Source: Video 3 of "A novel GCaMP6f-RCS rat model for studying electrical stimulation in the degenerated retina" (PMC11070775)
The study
The authors crossed RCS rats, which inherit a Mertk mutation and lose their photoreceptors, with Thy1-GCaMP6f rats, whose retinal ganglion cells carry a calcium sensor. They characterise the retina at 4, 8 and 12 weeks and use GCaMP6f Long-Evans rats as controls.

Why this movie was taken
It has no caption, but appears to belong to the ex vivo stimulation experiments. Isolated retina lies photoreceptor side down on an electrode array (30 µm electrodes) and receives cathodic current pulses (0.1 to 1 ms, 10 to 120 µA, 0.2 Hz). An upright microscope records GCaMP6f fluorescence at 10 frames per second. Single panel: grey is probably fluorescence (GCaMP6f brightens when calcium rises); the green overlay is unexplained, possibly marking pixels whose change from baseline passes a threshold. Strain, age, current, playback timing and scale are not given.

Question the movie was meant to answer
Does fluorescence in the retina change during electrical stimulation, and if so, where and when?

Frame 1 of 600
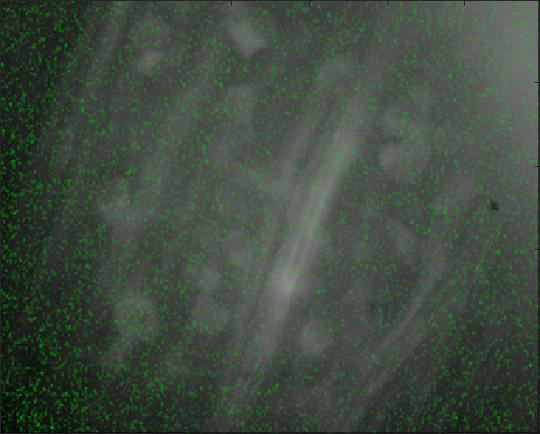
The inner surface of an isolated rat retina is at rest here, with its retinal ganglion cells holding calcium at a baseline that GCaMP6f reports as a dim glow. These neurons are the retina's only output: their rounded somata lie scattered on both sides of fascicles of their axons, which run roughly parallel through the nerve fibre layer, presumably toward the optic disc. Normally photoreceptors drive bipolar cells, which excite ganglion cells to spike. Spikes open voltage-gated calcium channels, and the sensor brightens, then fades over hundreds of milliseconds or more as calcium is cleared. In RCS rats, Mertk-deficient pigment epithelium fails to engulf shed outer segments, so photoreceptors die while many ganglion cells survive; whether this retina is RCS or control is not stated.

Current from below could excite ganglion cells directly, recruit them through bipolar cells, or trigger passing axons, whose spikes can travel back to distant somata. The pattern of responding cells would help separate these routes.

No soma or fascicle stands out as active yet. The brighter central bundle probably reflects more labelled axons or better focus, since one frame cannot show a rise. The overlay speckles the whole field, most densely where tissue is dimmest, as expected of noise rather than cellular calcium.

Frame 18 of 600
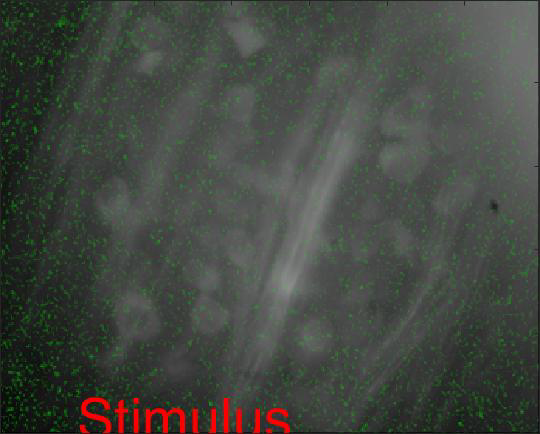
The ganglion cells have just received what the "Stimulus" label suggests is the first marked current pulse, but no soma or axon fascicle shows a clear calcium rise yet. That does not mean the pulse failed. It lasts at most 1 ms, whereas in neurons generally GCaMP6f needs tens of milliseconds or more to brighten after a spike, so a response would appear in the following frames.

Before the pulse, brief soma-sized clusters of overlay came and went. The most compact lay over a faint cell beside the central bundle, and it had gone by the time the label appeared. These may be spontaneous spikes, which ganglion cells often fire without photoreceptor input, but they are too weak and brief to separate firmly from noise. Any evoked response must exceed this background.

Several somata show a dim centre, consistent with GCaMP6f being largely excluded from the nucleus, as expected in healthy expressing neurons.

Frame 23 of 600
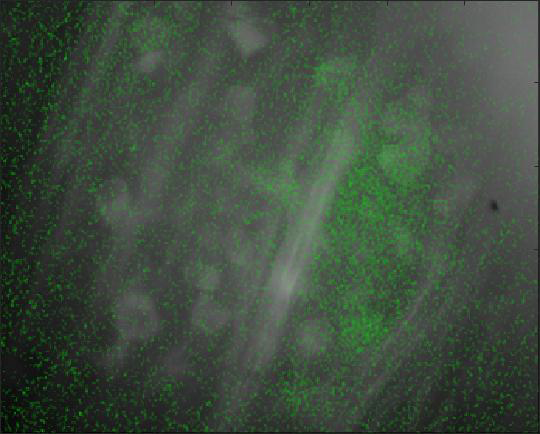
The retina has answered the pulse: calcium rises in a confined territory beside the central axon bundle, the first change that clearly exceeds the earlier background. GCaMP6f signal appears there one frame after the label, peaks about three to four frames after it, and is already weakening now, as expected when calcium enters during a brief burst of spikes and is then cleared.

Within this rise, ganglion cells respond unequally. A ring-shaped soma at the patch's edge brightens first and briefly, while somata at the upper end of the bundle, in the upper cluster and at the patch's lower edge peak later. Many cells across the bundle stay near baseline. The diffuse glow between somata is probably dendrites and out-of-focus cells, plus scattered light.

Such clustering suggests an electrode lies beneath the patch. No fascicle lights up as a streak, so passing-axon activation is not evident, though weak axonal signals could be missed. Direct and bipolar-driven excitation remain possible; the later peaks could reflect synaptic drive or longer spike trains.

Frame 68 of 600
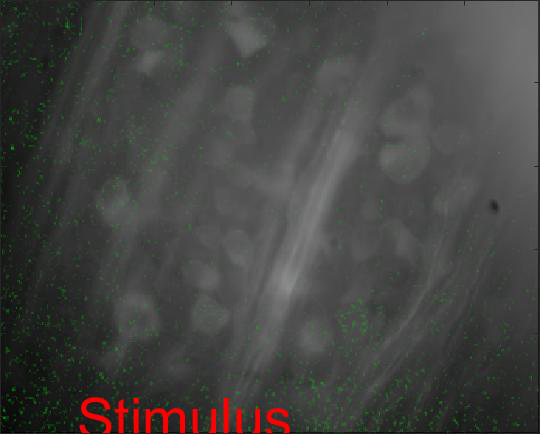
The ganglion cells have cleared the evoked calcium, and the next pulse is now being delivered to a largely resting retina. The patch beside the central bundle had faded almost completely by about 1.3 s after the first label, if each frame is 0.1 s. The two labels are 50 frames apart, which at that rate is 5 s and matches the 0.2 Hz stimulation.

The cells were not silent between pulses. About 2.7 s after the pulse, one ganglion cell beside the paired somata lit up strongly as a ring with a thin process, probably a proximal dendrite, and was dark again within 0.8 s. The larger paired cell and the soma at the bundle's upper end rose weakly with it, and the upper-end soma fired again alone at 3.4 s. At about 3.9 s a broader burst peaked in the tissue just beyond the lower-edge somata, with both of those cells joining weakly, and faded over about half a second. The sites and delays differ from those of the evoked patch, so these look like spontaneous bursts, though delayed network effects are possible.

At the new label, only one soma at the patch's lower edge shows faint signal, too weak to call evoked.

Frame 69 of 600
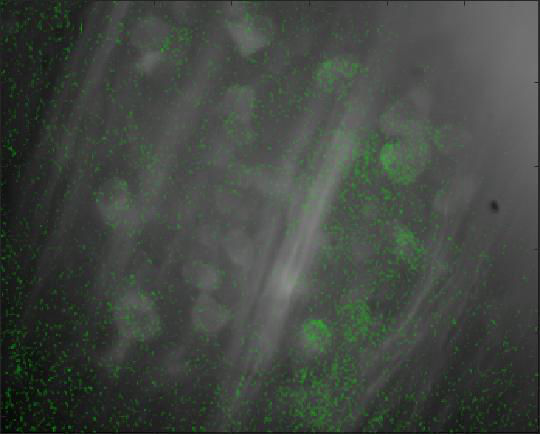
The second pulse has recruited ganglion cells within a single frame, about 0.1 s if playback matches acquisition. Calcium rises again in the territory beside the central bundle, at the same delay as after the first label. That repeat makes a stimulus-driven response much more likely than coincident spontaneous bursts. The response is weaker, though: above its pre-pulse level, the territory's signal is about half what it was one frame after the first label, and the diffuse patch is thin.

Several somata brighten almost together: the larger of the paired cells, the cell at the bundle's upper end, one between the pair and the lower edge, and two neighbours at the lower edge. One of these two already glowed faintly at the label, so part of its signal may predate the pulse. The smaller paired cell and most somata across the bundle change much less, so sensitivity or distance from the electrode probably differs. A weak rise in the upper cluster is less certain.

The central axon bundle shows no continuous streak. Near-simultaneous onset fits direct activation, but bipolar input within tens of milliseconds would look the same at this frame rate.

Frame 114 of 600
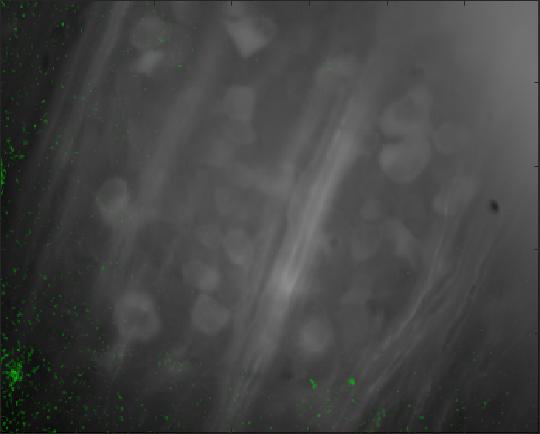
The ganglion cells have cleared the second evoked calcium load and returned to rest before the next pulse, due around frame 118 if the spacing holds. The response was strongest at its onset and peaked across the territory at about a quarter of the first, which had climbed for three frames. Weaker drive or less responsive cells could explain this; settings are not shown.

Most responding somata, including the larger paired cell and the two at the lower edge, are almost back to baseline within 0.8 s. The soma at the bundle's upper end fades within about 0.5 s, then glows faintly again at 0.8 to 1 s. That second rise points to renewed firing rather than slow calcium clearance.

No cell in the territory repeats the strong ring-shaped burst seen after the first pulse, which favours that burst being spontaneous. Faint signal in the upper cluster stays near noise. A compact patch at the dim tissue margin flares several times, appearing within a frame or two and fading over a few tenths of a second, while equally dim tissue beside it does not. This fits a spontaneously active cell, although no soma outline is visible. Background speckle thins, perhaps through bleaching, which could hide weak activity.

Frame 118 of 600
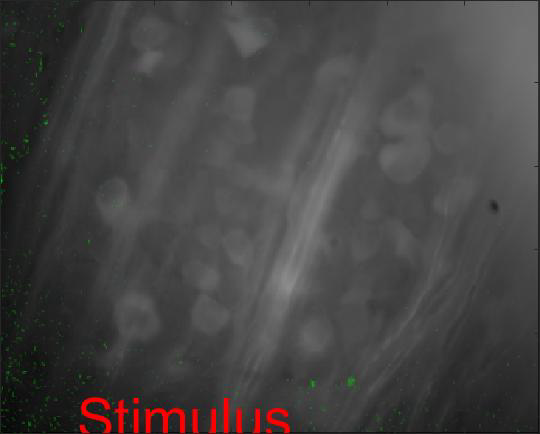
The ganglion cells are at rest as the third pulse arrives, so any calcium rise in the next frames can be judged against a quiet baseline. The label comes 50 frames after the second, keeping the 0.2 Hz rhythm. No soma in the responding territory carries a clear GCaMP6f signal, including the cell at the bundle's upper end that rose a second time after the last pulse. Five seconds therefore appears long enough for these neurons to clear the calcium load and avoid carrying it into the next trial.

The compact patch at the dim tissue margin dropped sharply within one frame and then faded toward background. Because it has flared repeatedly at the same place, it is more probably another brief transient in a cell there than random noise. Two small spots between the central bundle and the neighbouring fascicle persist through the label. They are much smaller than somata and were there before the pulse, so they are not evoked; they could be small processes or fixed artefacts.

The absence of a response at the label itself matches both earlier pulses, when calcium rose one frame later.

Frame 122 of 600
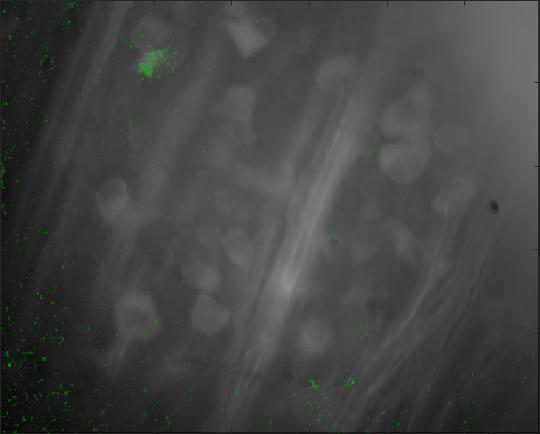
The third pulse again drives calcium into ganglion cells beside the central bundle, the third response to begin one frame after its label, so the stimulus very probably causes it. The larger paired cell, the cell below the pair and the two lower-edge neighbours brighten first. The lower-edge soma fades within about a frame, while the larger paired cell holds its signal for two or three. By now, about 0.4 s after the label, the territory is nearly at baseline.

At onset its signal was only about a sixth of the second response's, so the three have fallen in turn. Weakening synaptic drive or excitability could explain this if the pulses are equal, but the spacing is long for it: in mouse retina, ganglion cells desensitise at 20 Hz and not obviously at 2 Hz (PMC9407683). Lower current is possible, and bleaching could push weak signal below threshold.

A soma in the upper cluster, across the bundle, rises only about 0.3 s after the label, as these cells fade, and is still strongly active. Delayed synaptic drive is plausible, but a spontaneous burst remains possible. The soma at the bundle's upper end glows only faintly and briefly.

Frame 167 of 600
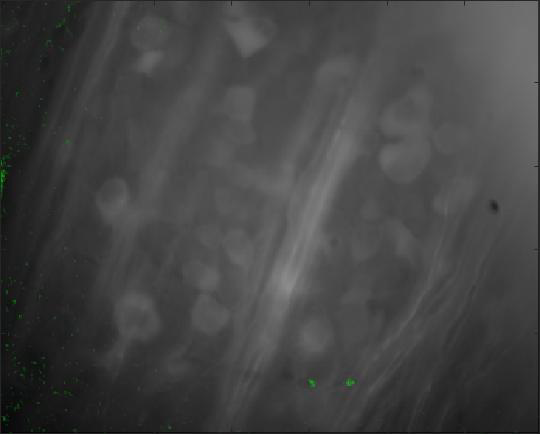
The ganglion cells have returned to rest after the third pulse, with the fourth due about one frame from now. The strongly active soma in the upper cluster lost nearly all its signal within about 0.3 s, as expected when a brief burst ends and calcium is pumped out of the cytoplasm. Its rounder neighbour then carried a faint, patchy signal, which was gone by 1.5 s after the last note and returned weakly around 3 s, when the soma at the bundle's upper end also glowed faintly for two frames. These signals are close to noise, but their appearance without a new pulse hints at low spontaneous firing, making a delayed evoked response a less secure explanation for the earlier burst.

The rest of the territory beside the central bundle stays quiet, so the pulse left no sustained calcium load there. The two tiny spots between the fascicles persist for over 4 s without decaying like the somatic transients, favouring a fixed artefact over spiking. Background speckle keeps thinning; if bleaching contributes, weak activity could be missed.

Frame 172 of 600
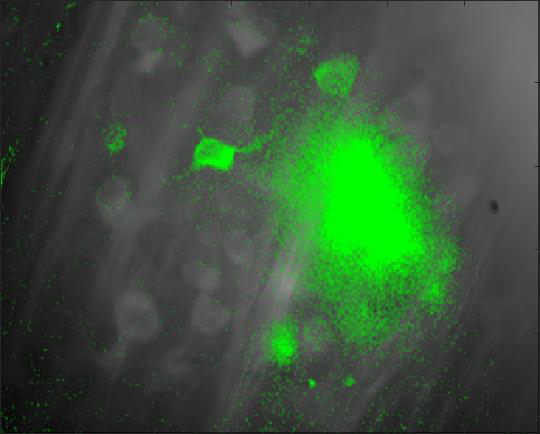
The fourth pulse drives a much larger calcium response, recruiting ganglion cells well beyond the usual territory. Signal again begins one frame after the label, strongest in two somata between the paired cells and the central bundle and in the cell at the bundle's upper end. It peaks a frame later and is now retreating from the edges as calcium clears, fastest where it was weakest. A higher current or longer pulse would explain the jump, though settings are not shown. Such strength makes dye bleaching an unlikely reason for the weak third response.

Across the bundle, a soma barely visible at rest lights up with its processes, peaking one frame after onset. Its thickest process points toward the active zone, so current reaching that process or synaptic input could have excited it, while nearby somata stay near baseline. The dense core merges several cells, probably with out-of-focus tissue and scattered light. No continuous axonal streak appears, but bright resting bundles would mask a small fractional rise.

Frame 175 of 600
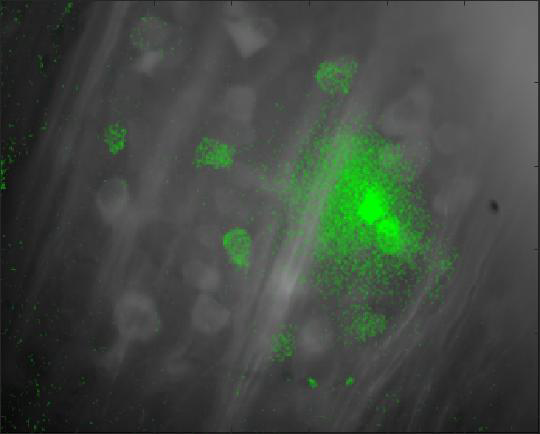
The ganglion cells are now clearing the large calcium load from the fourth pulse, and the different decay rates separate cells that had merged. The diffuse glow retreats within about 0.3 s, leaving two touching somata at its core as the strongest signal. They probably fired most or hold more calcium, while the haze from dendrites, out-of-focus cells and scattered light drops below threshold first. In the responder across the bundle, the process fades before the soma. A thin process has more membrane per volume to extrude calcium, though its weaker signal would also disappear sooner. A small soma farther away barely fades.

One cell runs against the trend: a soma on the far side of the bundle, silent in the last note, brightens about 0.5 s after the label and strengthens as its neighbours decay. That is too late for a spike triggered directly by the pulse, so prolonged synaptic drive or a spontaneous burst is more likely. The late riser after the third pulse was a different cell, so neither explanation is settled.

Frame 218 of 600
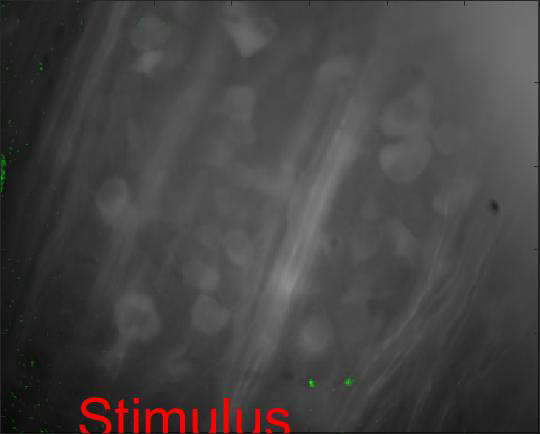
The ganglion cells have cleared even the large fourth response, so the fifth pulse, 5 s after the last, reaches a resting territory. No soma there holds calcium above baseline, so the stronger drive left no sustained overload of the kind expected from membrane damage.

Clearance was uneven, and one core soma fired again on the way. Of the two touching core somata, the one farther from the bundle was the dimmer in the last note, but one frame later, about 0.8 s after the pulse, it jumped back to full intensity, with faint signal extending from its outer side, probably a process. It stayed near saturation for about half a second, edged up once more at about 1.8 s together with its partner, and was dark by about 2.9 s. The partner decayed to a faint trace by about 1.5 s. Slow calcium extrusion alone could not re-brighten a cell, so lingering synaptic drive or spontaneous bursting is more likely. The haze and most somata, including the late riser across the bundle, were quiet by about 1.4 s.

The two tiny spots persist unchanged, further favouring a fixed artefact.

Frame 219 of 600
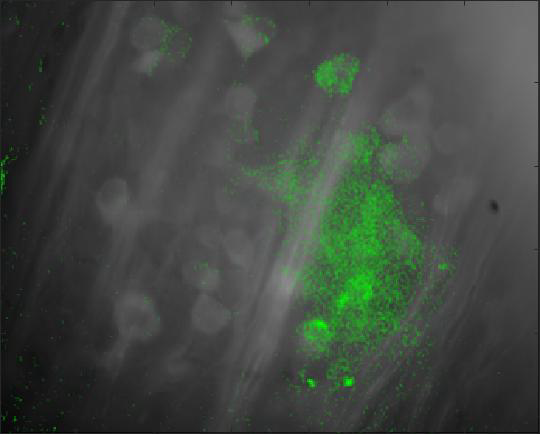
The fifth pulse again recruits a broad group of ganglion cells, with calcium rising one frame after the label for the fifth time. The large fourth response was therefore not a one-off, and it left these cells excitable. They respond less, however: at this same phase the signal across the territory is about a third of the fourth's, and the soma across the bundle that lit up with its processes is silent. Adaptation at a fixed setting or a lower current could explain this.

The GCaMP6f rise is strongest in a core between the central bundle and the neighbouring fascicle, and in a lower-edge soma whose cytoplasm brightens most on the side facing that core. Diffuse signal, probably from dendrites and out-of-focus cells, continues across the bundle to a tapering process. The large paired somata rise only weakly, so nearness alone may not set sensitivity.

The soma at the bundle's upper end responds strongly, although quiet tissue separates it from the core. Its axon or dendrites may pass near the electrode, making a back-travelling spike possible, but no axonal streak confirms this. Bipolar input also remains possible.

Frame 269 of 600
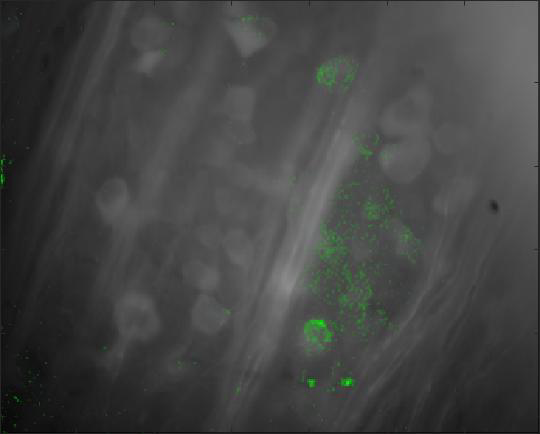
The ganglion cells cleared the fifth calcium load quickly, and the sixth pulse, labelled one frame ago, now recruits fewer of them. The fifth response faded from its onset and was back to baseline within about 0.4 s, except that the upper-end soma peaked two frames after onset and cleared by about 0.5 s. No late burst like that after the fourth pulse is evident.

At this same early phase, the signal across the territory is about an eighth of the fifth's. The lower-edge soma lights up as a clear ring, and the upper-end soma responds moderately. Several core cells and one small soma near the paired cells glow faintly, while the haze and the responders across the bundle are missing.

This completes a second run of three falling responses, as after the first three pulses. A stimulus that stepped up at the fourth pulse, with adaptation following at each strength, would explain both runs; pulse-by-pulse changes in current remain possible. Current alone fits less easily: the larger paired cell, which responded early to the weaker second and third responses' pulses, is silent now, so the order of recruitment is not fixed.

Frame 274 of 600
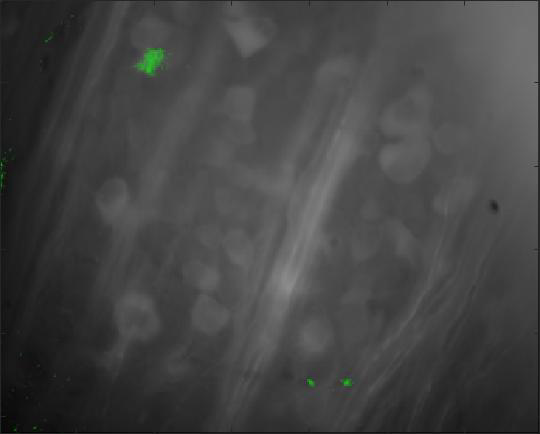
The sixth pulse's response is ending beside the central bundle just as a distant ganglion cell fires. The core cells and lower-edge soma lose their GCaMP6f signal within about 0.2 s, consistent with only a few spikes each. The upper-end soma dips slightly, peaks two frames after onset, then is cleared by now, again lagging the others.

In the upper cluster, the angular soma below its rounder neighbour starts rising about 0.3 s after the labelled pulse, jumps to its peak a frame later with short processes lit on both sides, and is now fading, processes first. It appears to be the cell that burst after the third pulse, also rising at about 0.3 s and peaking at 0.4 s. That recurrence revives a delayed evoked response, which I had judged less secure. The lag is far too long for direct spiking, so slow network excitation or rebound from inhibition is possible. No such burst followed the fourth or fifth pulse, so coincidental spontaneous bursting remains open.

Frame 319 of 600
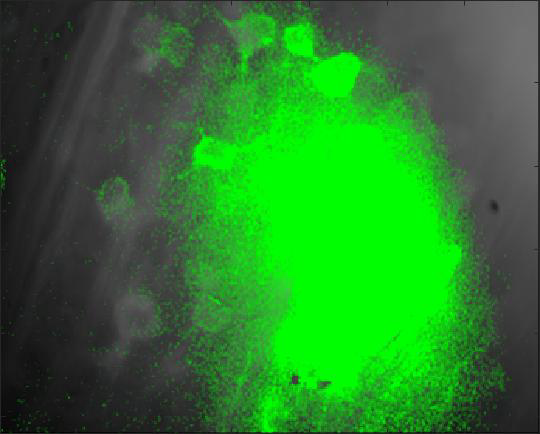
The ganglion cells return to rest, then answer the seventh pulse with the largest calcium response so far. The territory is still quiet in the labelled frame just before this one, so the surge is not a build-up.

The response stays centred between the central bundle and the neighbouring fascicle, but now engulfs most of the larger paired cell. Somata at and above the bundle's upper end light up, as does one across the bundle with a process reaching toward the core, and more distant somata brighten weakly. This gradient suggests stronger current over a wider area. Scattered light and out-of-focus dendrites probably inflate the solid core, so it is not all separate active cells. A large soma farther out stays silent.

The sixth and seventh pulses followed similar rests, so recovery alone cannot explain the jump, but a stronger stimulus can, as at the fourth pulse. A companion recording from the study also jumps at its fourth and seventh pulses, which suggests that the strength steps up every three pulses. The decline within each set would then be adaptation rather than falling current. No axonal streak separates from the glow.

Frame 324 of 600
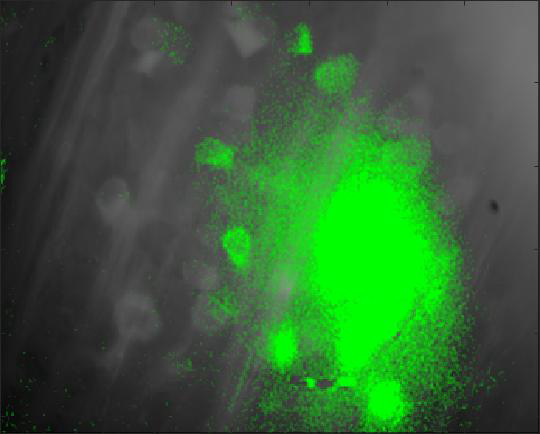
The seventh pulse's response peaks one frame after onset, and the ganglion cells are now clearing calcium while a few fire late. At the peak the glow reaches the upper-end soma. It then retreats inward over about 0.4 s, with distant cells such as the angular soma in the upper cluster fading first, and leaves a persistent core beside the central bundle. Across the bundle, the responder's branching process toward the core dims before its soma, as after the fourth pulse.

As the haze thins, another soma across the bundle brightens into a clear ring about 0.5 s after the pulse. It appears to be the same cell that fired late after the fourth pulse, at nearly the same delay. A neighbour below it peaks slightly earlier and more weakly, and a compact soma beyond the lower-edge cells strengthens from about 0.4 s. These rises against the general decay cannot be mere unmasking and are too late for direct spiking. The repeat in one cell makes prolonged network drive after strong pulses more likely than chance bursts.

The bundle now shows less signal than its surroundings, perhaps because bright resting axons dilute fractional change.

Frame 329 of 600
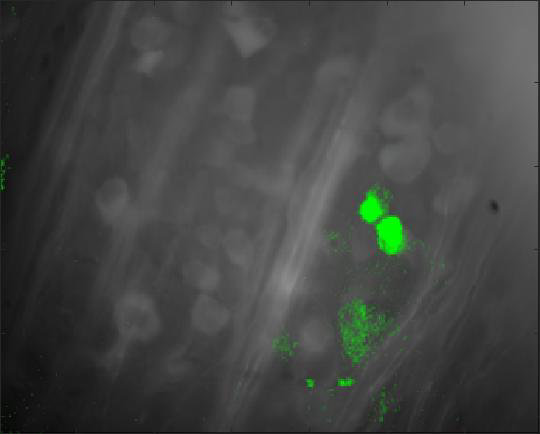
The ganglion cells clear most of the seventh response's calcium within about half a second, leaving two touching core somata still intensely active about 1 s after the pulse. The diffuse haze thins first, and the upper-end soma and the late-firing ring across the bundle are dark by about 0.3 s into this interval, so that late burst was brief. The compact soma beside the bundle and the lower-edge soma fade more slowly to traces, and a larger, mottled patch below the core lingers faintly.

The persistent pair appears to be the same pair that outlasted its neighbours after the fourth pulse, so prolonged signal after strong drive looks characteristic of these cells. They probably keep firing or extrude calcium slowly. Both are barely visible at rest, so a low baseline would also exaggerate their fractional rise. Their solid fill could mean sensor in the nucleus, where calcium clears slowly, but display saturation could hide a dim centre or a gradual decay.

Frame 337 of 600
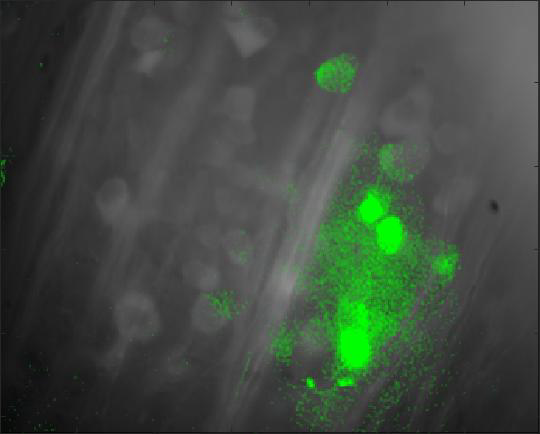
The ganglion cells fire again in the same territory about 1.6 s after the seventh pulse, when 0.2 Hz stimulation should leave them undriven. The touching core pair is still fading when the upper-end soma and the mottled patch below the pair begin to glow together. About 0.2 s later calcium jumps across the area beside the central bundle and the pair brightens again. This surge largely subsides within 0.2 s, then a stronger one follows, with a lower-edge soma now intensely active and part of the larger paired cell joining.

No stimulus label precedes either surge, every label so far has kept the 50-frame rhythm, and most distant somata stay quiet, arguing against an extra pulse or a field-wide focus or lamp change. A companion recording also shows group bursts before its first pulse. Grouped firing through shared synaptic input or gap junctions is therefore plausible; rhythmic ganglion cell bursting that needs both is known in degenerated mouse retinas (PMC4709854), though this strain is not stated. Current alone may not define this territory, and renewed firing helps keep the pair bright.

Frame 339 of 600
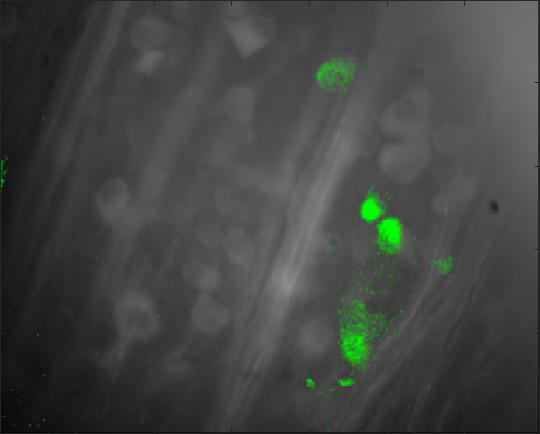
The ganglion cells end this undriven surge as abruptly as they began it, so it was a brief shared burst rather than the start of sustained firing. Within about 0.2 s the diffuse signal beside the central bundle almost vanishes, and the larger paired cell and the weak responders across the bundle fall silent. Thresholding probably makes this loss look faster than the underlying calcium clearance. No third surge follows yet.

The lower-edge soma stays intensely active for one frame, then drops to a mottled signal. The touching core pair remains bright, although the intensely lit area of both partners shrinks by almost half. Strong activation alone therefore does not guarantee a prolonged signal; the pair probably carries more calcium, clears it more slowly or keeps firing. The upper-end soma dims gradually, its centre first, again lagging the haze.

This rapid, uneven decay resembles that after labelled pulses, so the decay alone does not show what started the surge.

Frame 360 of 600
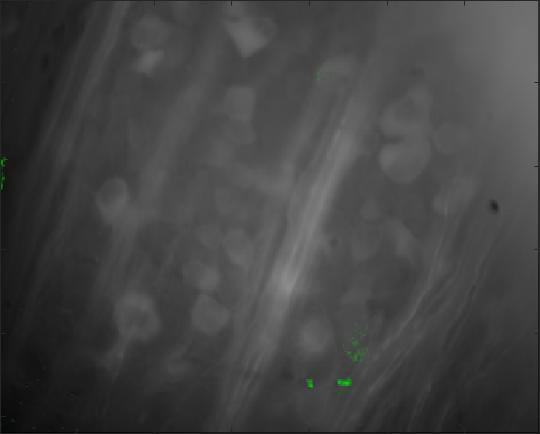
The ganglion cells keep firing in brief bursts without a pulse, and the activity moves to the lower end of the territory before fading. About 2.6 s after the seventh pulse, calcium jumps within one frame across the lower-edge somata and the tissue on both sides of the bundle's lower end, the widest burst of this undriven series, and the upper-end soma fires with it. Most of the signal is gone within 0.3 s. One lower-edge soma then bursts inside a diffuse halo at about 3.5 s and again, with less halo, at about 4 s, and is nearly dark now.

The bursts come at uneven gaps of 0.3 to 0.8 s with a changing footprint, which favours spontaneous or network-driven firing over repeated unlabelled pulses at one site. A thin streak along the bundle's lower margin lights and fades with the widest burst and could be an active axon, but slight tissue movement could also create such an edge.

The touching core pair, almost faded, brightens again with that burst although the haze below does not reach it, then is nearly dark by about 3.3 s. Renewed firing thus helps prolong the pair's signal, though slow clearance may add to it.

